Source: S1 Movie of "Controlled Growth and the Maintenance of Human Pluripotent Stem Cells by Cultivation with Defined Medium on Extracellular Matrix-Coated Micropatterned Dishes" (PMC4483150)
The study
The authors test a new serum-free defined medium (SPM) for human ES and iPS cells without feeder cells, on dishes coated with recombinant human vitronectin-N either over the whole surface or only in small round spots made by photolithography. They compare cells grown as clumps, as single cells on fully coated dishes, and as single cells on patterned dishes.

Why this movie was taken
It follows the human iPS cell line PFX#9 in SPM on a patterned 35-mm dish, seeded as a single-cell suspension. Each dish has 199 coated spots, designed to be 1 mm across; the surface between them carries a UV-crosslinked PVA-based polymer that the vitronectin does not coat. Single field, transmitted light (apparently phase contrast), with no fluorescent marker. Time lapse up to 96 h, 97 frames, so probably about one frame per hour (interval not stated for the movie). No clock or scale bar is visible in the frames supplied.

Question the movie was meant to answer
How do the seeded cells behave over time on and around a coated spot, and how does the area they occupy change?

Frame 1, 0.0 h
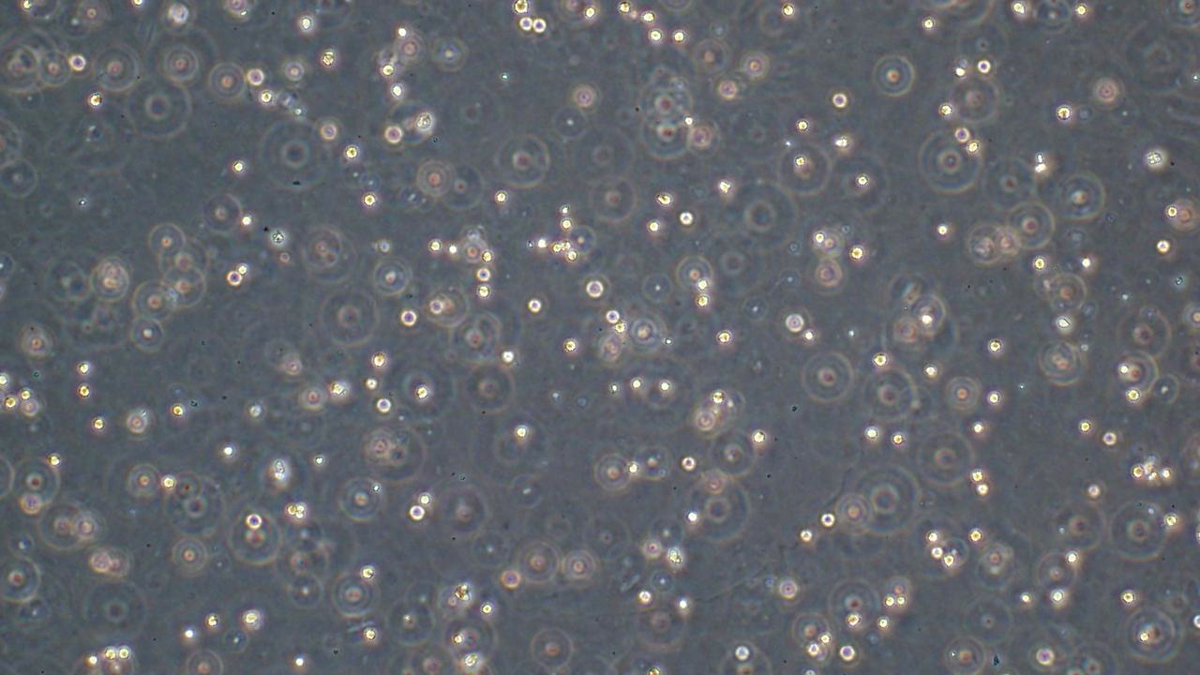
These human iPS cells have just lost their neighbours. They normally live as a tight epithelial-like sheet, joined by E-cadherin and anchored through integrins, with αvβ5 known from other work as the main receptor for vitronectin's RGD site. Dissociation breaks both supports, and in other studies it drives Rho/ROCK-dependent actomyosin contraction, blebbing and often death, so prompt attachment and renewed cell contact matter for survival. Here vitronectin is offered only on the spot, while the hydrated PVA-based polymer around it should give integrins nothing to hold. The experiment asks whether adhesion confines the cells to the spot, and whether they then regroup, divide and fill it.

At this moment the cells are still settling. Many are suspended at different heights in the medium, seen as defocused ring patterns, while others have reached or nearly reached the dish surface as sharp, bright, rounded bodies. None has clearly flattened or put out a lamellipodium, so firm adhesion has not visibly begun. The cells lie singly or in small chance groups across the whole field, with no spot boundary apparent, as expected if gravity delivers them everywhere and selection comes later, through adhesion. The smallest bright particles may be debris or dying cells; roundness alone cannot tell which cells are viable.

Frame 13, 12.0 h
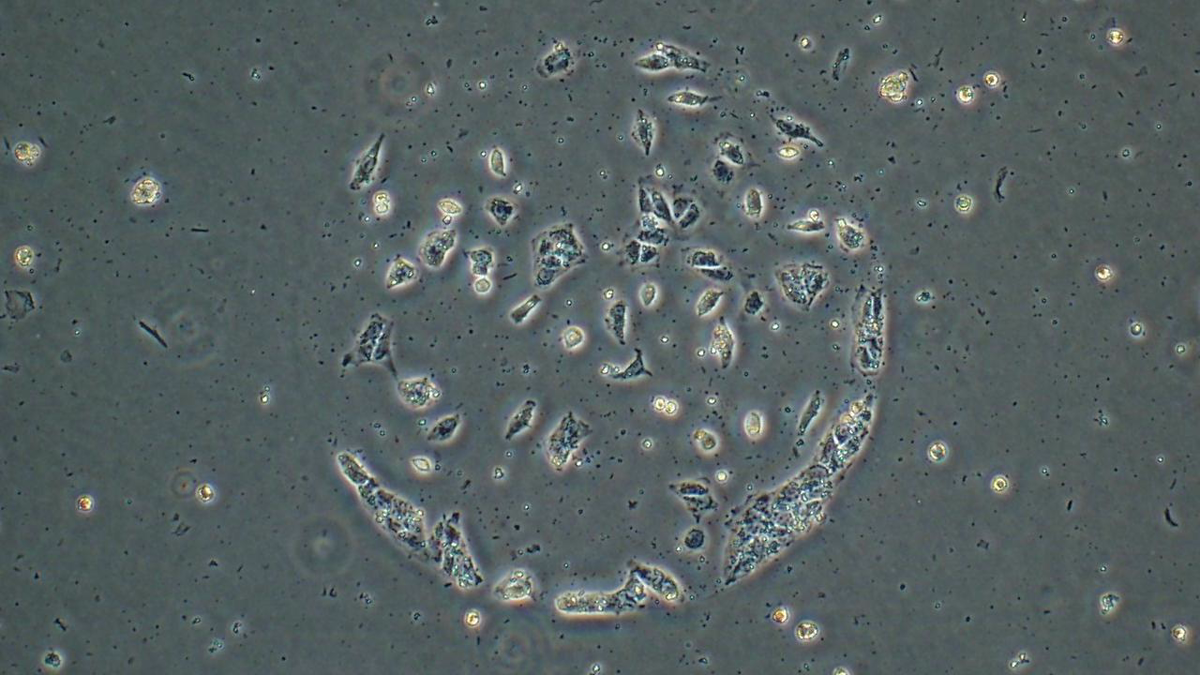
Adhesion has now sorted the cells. By 1 h many inside a circular area had already begun to flatten into angular shapes, whereas those outside stayed round, as expected if integrins grip vitronectin but find nothing to hold on the polymer. Loose cells on the polymer fell to about a third of their starting number by 3 h, and those piled at the rim disappeared between 2 and 3 h; a medium change or other disturbance would explain that step, though none is documented.

The lower and one lateral part of the rim caught the most cells. Because the opposite arc is sparse, drift of unattached cells toward that side is likelier than a uniformly stickier edge. Between 2 and 4 h these cells merged into compact bands, probably through E-cadherin contacts and actomyosin tension.

Change then slowed: cells covered roughly 30% of the spot at 3 h and 36% at 12 h, as the largest band widened inward behind a fixed outer edge and two lower groups joined. Interior cells spread, elongate and form small clusters. Some are probably already dividing: one spindle-shaped cell rounded into two equal, touching lobes at 10 h and flattened again as one longer body by 11 h, and another became a bright doublet at 12 h. An hour between frames hides the mitosis itself, but equal lobes fit cytokinesis better than simple rounding.

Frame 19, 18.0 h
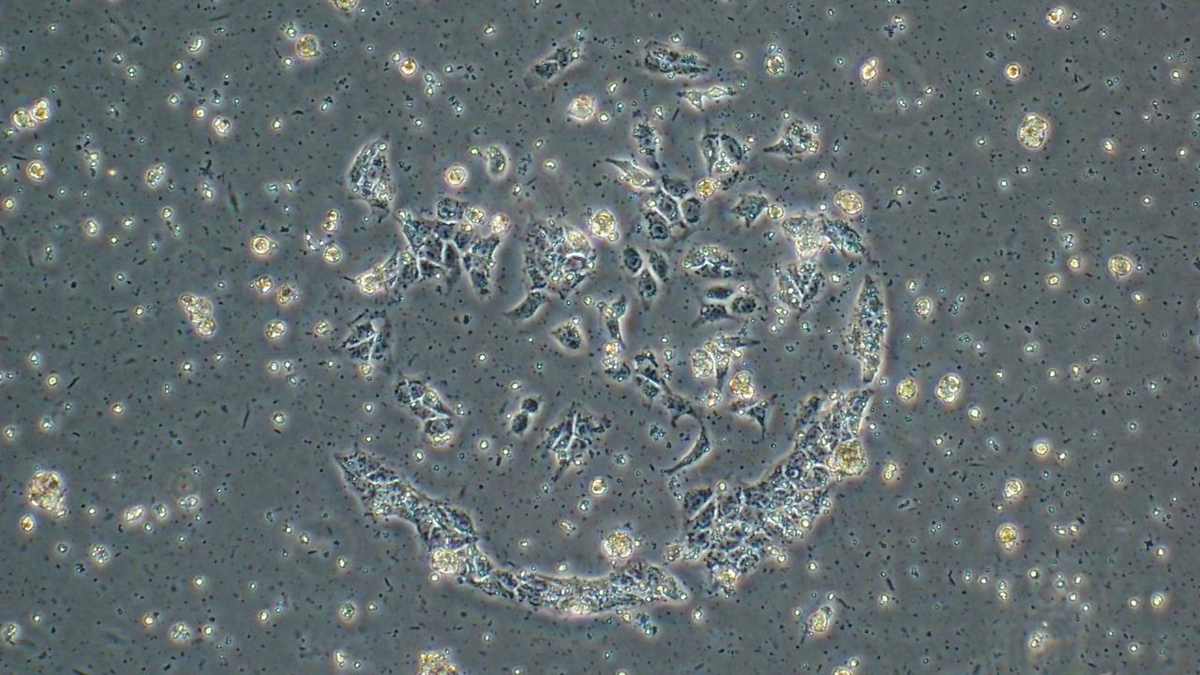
The attached cells are rebuilding an epithelial-like sheet by spreading, joining and probably dividing, still within the vitronectin spot. The lower rim groups fused into one arc by 15 h, and by 18 h it nearly meets the larger side band, whose inner edge has advanced while its outer edge holds the boundary. Interior cells have become more angular, put out protrusions and linked into small patches with bright cell-cell borders, probably through Rac-driven lamellipodia and E-cadherin contacts. Single interior cells turned into pairs of equal, rounded, touching lobes at 14 h and again at 16 h, then re-spread within an hour, which is best read as cytokinesis; the daughters stay together and are hard to tell apart afterwards. Even so, cover rose only from about 36% to 40% of the spot by 16 h.

Between 16 and 17 h rounded cells and clumps on the polymer increased nearly fourfold, with slightly more at 18 h. That is too sudden for proliferation; disturbed medium probably redistributed loose cells, since those on the polymer had mostly rested in place for the previous ten hours. They are not all inert: by 18 h several clumps sit on the side band and interior patches, and one on the upper side has begun to merge with the cells beneath it.

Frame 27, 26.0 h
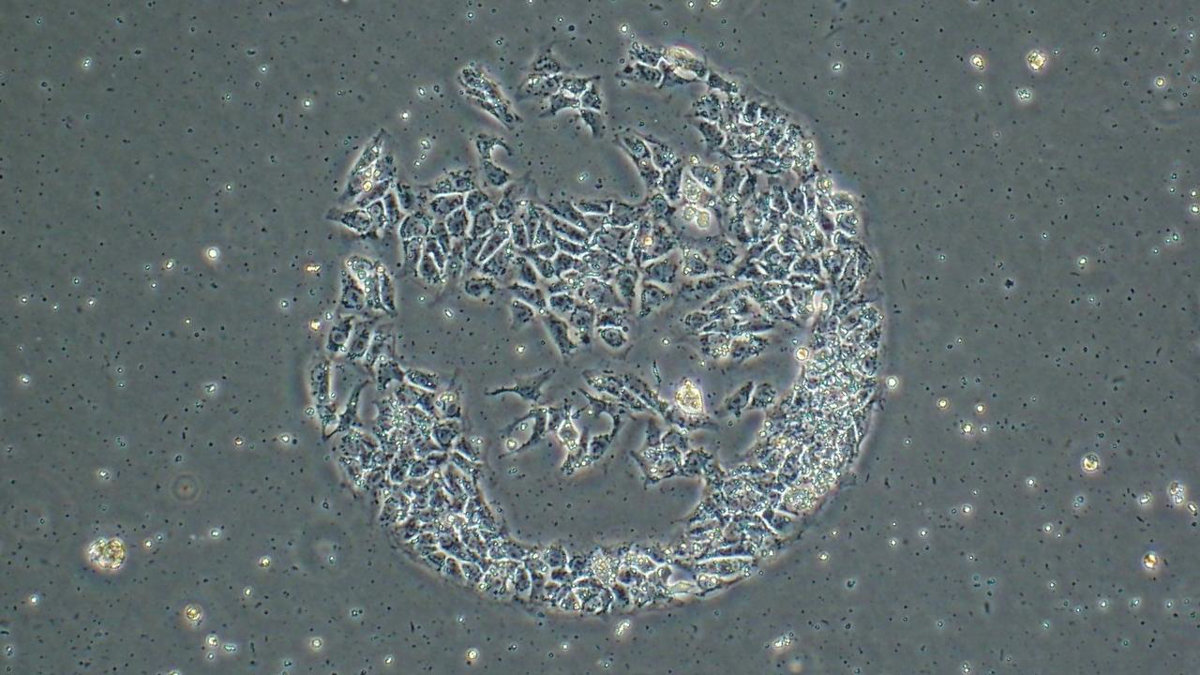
The iPS cells are joining separate patches into a gapped network, helped by newcomers. Clumps that landed at 17-20 h on the side band and upper-side interior patches flatten into them within an hour or two, so many loose cells were alive and able to attach where vitronectin or other cells offered a hold. The lateral rim groups link up by 21 h and the lower arc becomes one with them by 22 h.

Cells cover about 40% of the spot at 16 h, 52% at 20 h, 63% at 24 h and 73% at 26 h, far faster than before. The first part of this rise follows the landing of loose cells, though some still resting on top inflate it. From 24 h the gain comes with few loose cells about: interior and lateral cells close on each other and upper-side patches fuse into a broad field of distinct, bright-bordered cells. Spreading, probably with Rac-driven lamellipodia stabilised by E-cadherin junctions, must contribute, because division alone would not raise cover so fast.

Loose cells fell sharply by 19 h and almost vanished at 24 h, as a medium change would do. The formerly sparse rim arc now holds spread cells, so it was adhesive and merely under-seeded. The outer edge traces the circle without crossing onto polymer, while large bare gaps remain inside.

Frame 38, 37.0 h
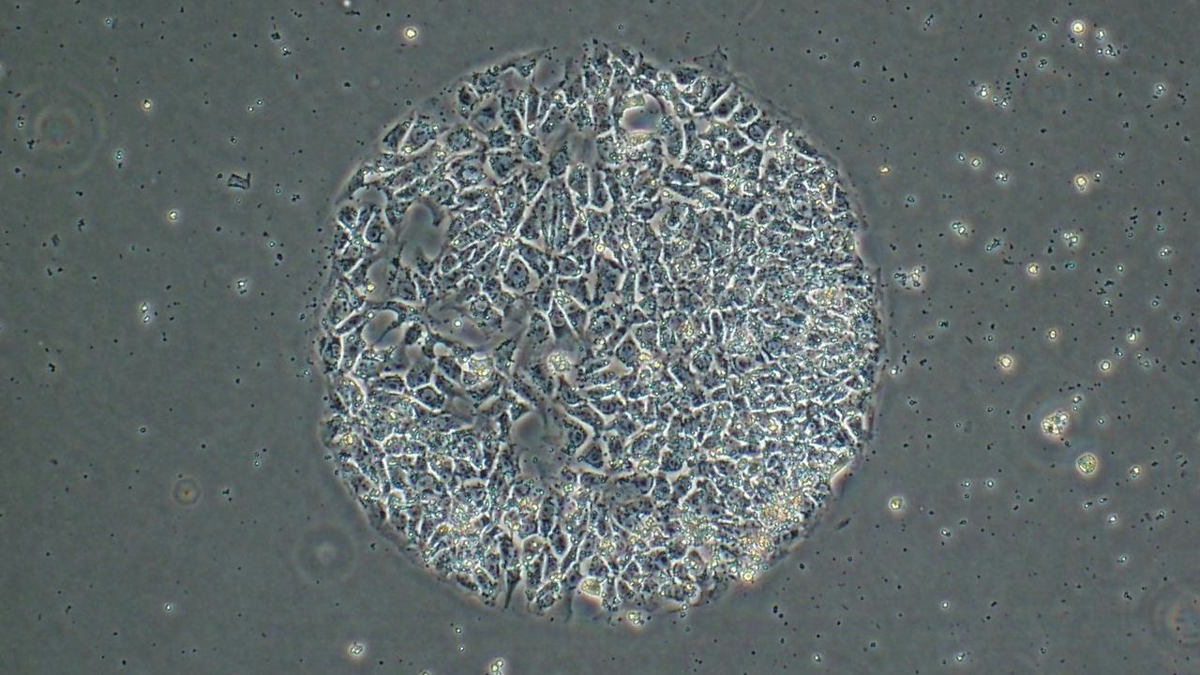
The iPS cells have turned a gapped network into an almost confluent epithelial-like disc. Filling stayed fast at first, at about 4% of the spot per hour, taking cover from roughly 73% at 26 h to 84% at 29 h; it then slowed to 92% by 33 h and 95% by 37 h as free vitronectin ran out. Closure went from gap edges inward: the large lower opening narrowed by 30 h and was mostly covered by 32 h, while the interior gaps on the sparser side and the upper gap took until 35-37 h. Only small holes remain, some bordered by thin, flattened cells, suggesting lamellipodial crawling.

Spreading alone now looks insufficient. Cells have covered the gaps while those in the earliest-filled rim remain small and crowded, so proliferation probably contributes, although single divisions can no longer be picked out in the sheet. The sparser side still has larger, looser cells, a legacy of uneven seeding.

The outer edge has not advanced. Loose material rose again on the polymer at 26-29 h, then settled. Rounded cells rest there in nearly the same places from 32 to 37 h without flattening, consistent with contact but no productive integrin adhesion. Further growth should therefore raise density more than area.

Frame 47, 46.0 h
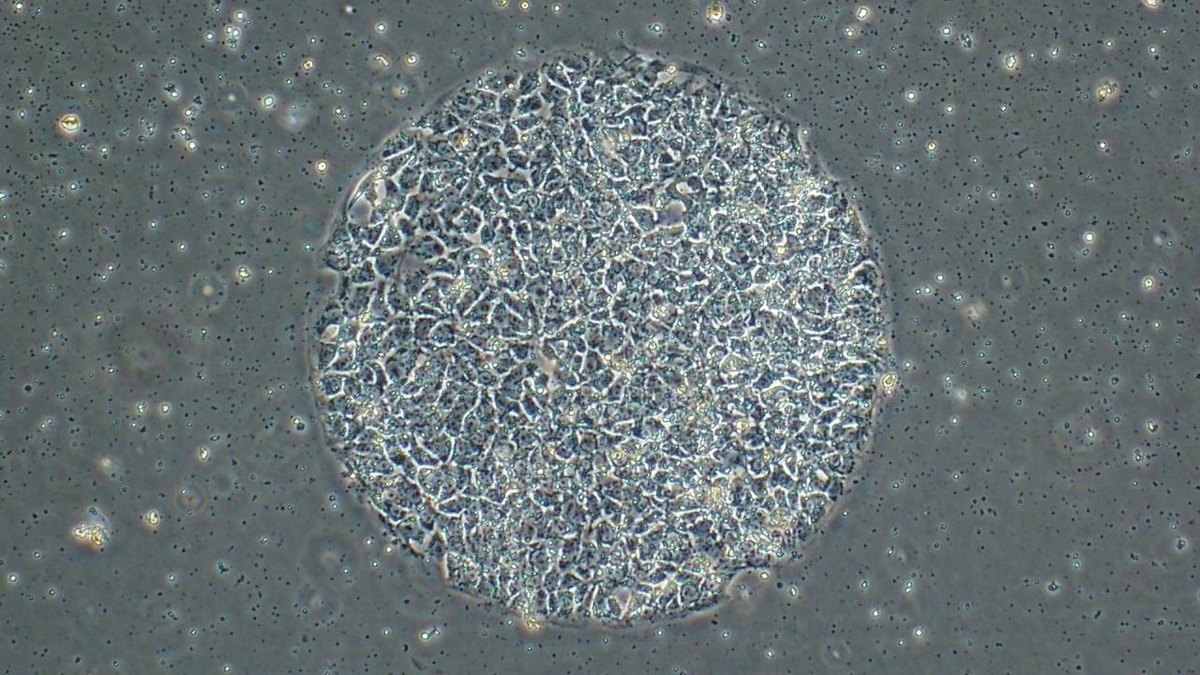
The iPS cells have all but closed their sheet, covering about 99% of the spot by 46 h, and are now packing it more tightly. The central-lower gap was still open at 40 h, shrank to a slit by 43 h and closed by 44-46 h, while the large opening on the sparser side lasted until 44 h and is now largely filled. The larger, looser cells there have given way to smaller, polygonal, bright-bordered ones, so the seeding imbalance has faded though not vanished. Crawling closes holes but cannot by itself pack more cells into a fixed area, so proliferation is now the likelier driver, although I cannot follow single divisions inside the sheet.

The sheet is not static. A smooth bay opened at the lower rim between 38 and 39 h, when new rounded gaps also appeared inside the disc, and another opened on the sparser side by 41 h. The lateral bay had nearly closed by 46 h, whereas the lower one had only shrunk. Openings that form within an hour and have smooth, concave edges suggest retraction or cell loss under junctional tension, with re-spreading afterwards. Overall the disc's outline has barely changed, supporting polymer confinement. Loose cells stay in place until 41 h, then are stirred up again without colonising the polymer.

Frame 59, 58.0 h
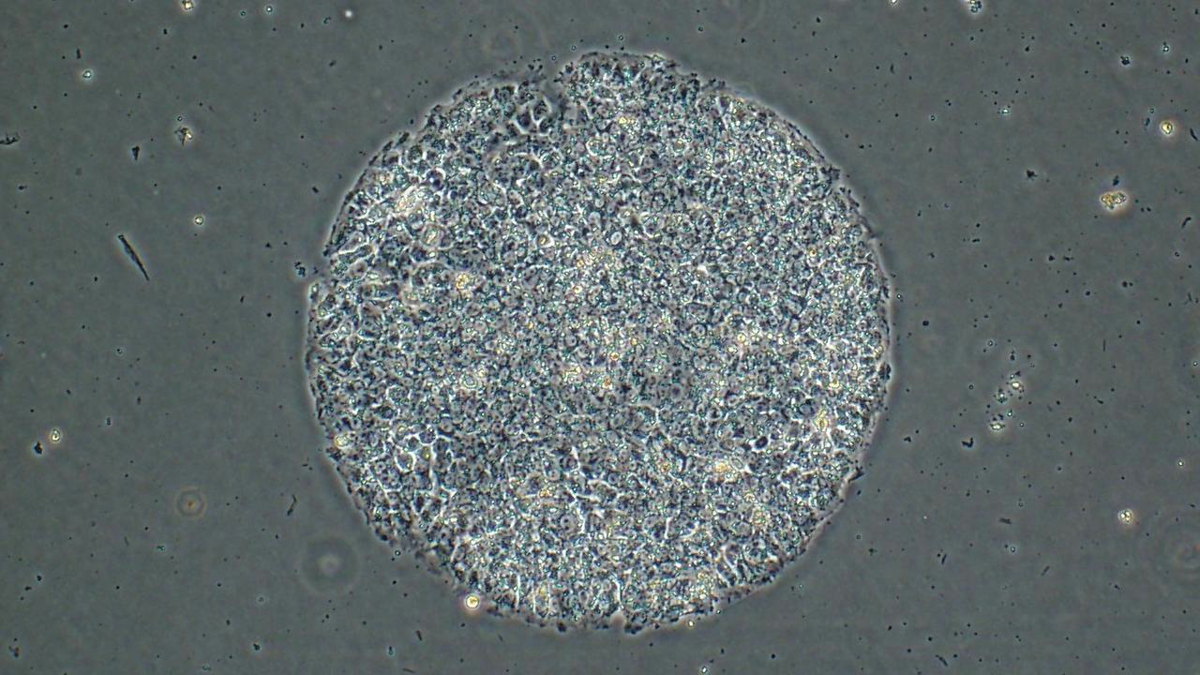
The iPS cells are turning from a loosely bordered sheet into a finely packed epithelial disc. The texture has been getting finer since about 42 h, and the change is fastest between 48 and 51 h, when the broad bright borders fade over most of the disc and leave small, tightly apposed cells, some with visible nuclei; larger bordered cells linger near the upper rim. Borders look unusually strong at 48 h itself, so part of the apparent jump is probably a passing response to medium change, or a focus effect, on top of steady packing. Proliferation would explain the gradual part, and closer junctions and flattening against neighbours may explain the faster part.

The sheet also reopened. Rounded holes appeared on the sparser side between 47 and 48 h, with a bay at the rim beside them, and closed by about 54 h; the lower bay sealed by 51-52 h. An upper-rim notch, evident from 50 h, has narrowed but persists, consistent with local retraction and re-spreading. Loose cells nearly vanished at 48 h, just as at 24 h, which suggests daily medium changes; flow may therefore have helped open the holes by pulling away weakly held cells.

Bright clusters on the disc may be extruded or piled-up cells. Loose cells return at 50 h, thin by 51 h and then hardly move. The rim lies only about 2% farther out than at 46 h, so the adhesive boundary still holds.

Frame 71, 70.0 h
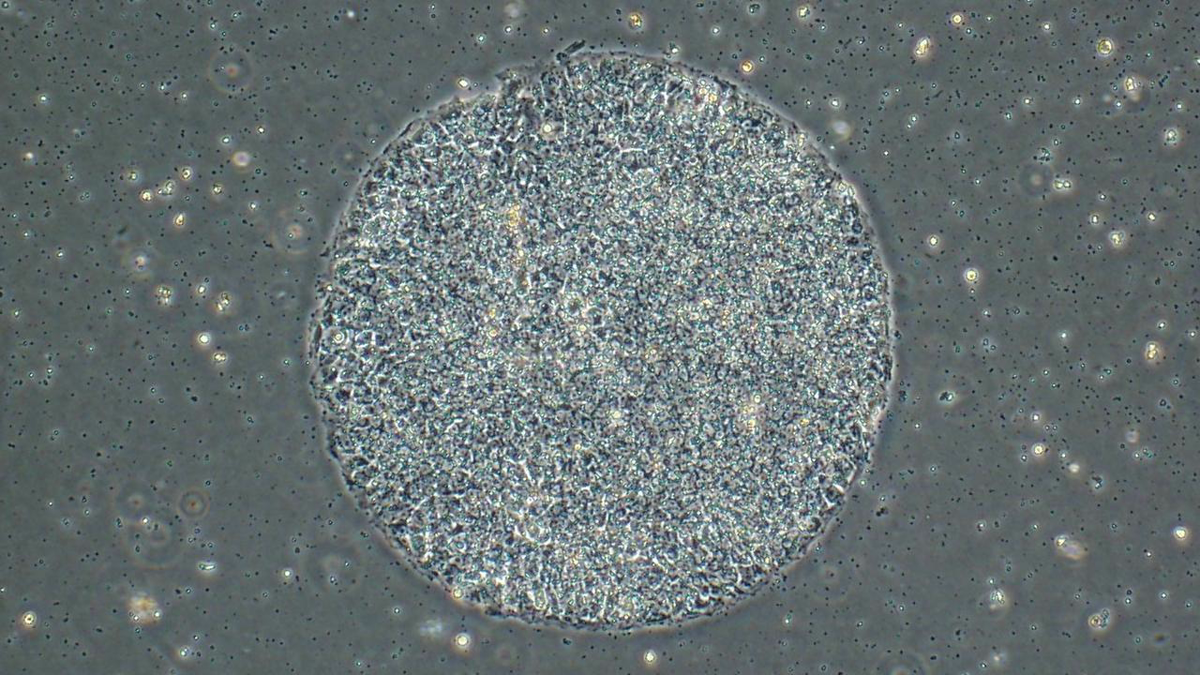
The iPS cells keep packing more tightly within a nearly fixed area, so the sheet is now growing in density rather than in width. Between 58 and 66 h most patches of larger, bright-bordered cells shrink back, although some remain along the sparser side and lower margin at 70 h. This gradual change over hours fits proliferation, probably with cells becoming taller and narrower or beginning to stack, but I can resolve neither mitoses nor depth.

The rim is still being remodelled. Thin cells largely fill the upper notch by 64 h, but a small gap pulls open there at 65 h and a step in the outline remains at 70 h. On the sparser side a smooth bay opens between 62 and 63 h with bright, rounded cells at its inner edge, and is covered again by 67-68 h; local cell death or extrusion is as likely a cause as tension.

Bright clusters on the disc shift position until 64 h, then most are gone at 65 h, just as loose cells flood the polymer. They were therefore probably extruded or dying cells held weakly on top and freed by a disturbance. Cells that had rested in place on the polymer since about 55 h are displaced too, so lying still for many hours did not mean firm attachment. The newcomers stay rounded, and the disc's edge still holds.

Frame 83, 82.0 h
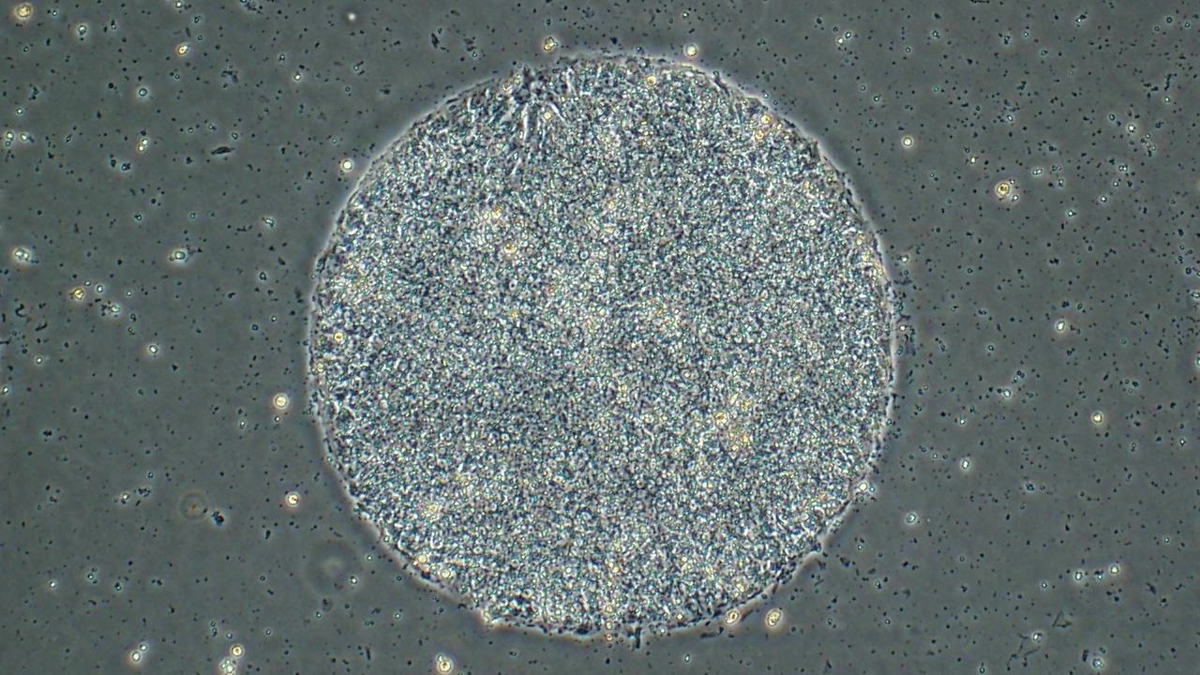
The iPS cells are still adding density inside a nearly fixed footprint, but the visible change is slowing. Bright-bordered cells persist along the sparser side and lower margin at 70-72 h, then give way to finely packed cells by about 78 h, with little further change by 82 h. Continued proliferation with narrowing or stacking best explains this, though mitoses and depth remain unresolved. The slowing may reflect crowding, or simply texture too fine to read.

The margin behaves differently. Cells there look flattened and elongated along the edge, and streaked at the former upper notch. In other human pluripotent colonies on vitronectin, edge cells carry contractile actin bundles joined to large, stable adhesions [PMC6802214]; something similar may hold this boundary.

Loose cells reach their highest count since seeding at 71 h and nearly vanish at 72 h, the third clearance 24 h apart after those at 24 and 48 h, so a daily medium change is the likeliest cause. They return in bursts at 73 h and 76-77 h, then mostly rest in place from 79 h. Dark fragments, probably debris, accumulate on the polymer. None of this material visibly spreads, and the sheet does not cross onto the polymer as a spreading layer.

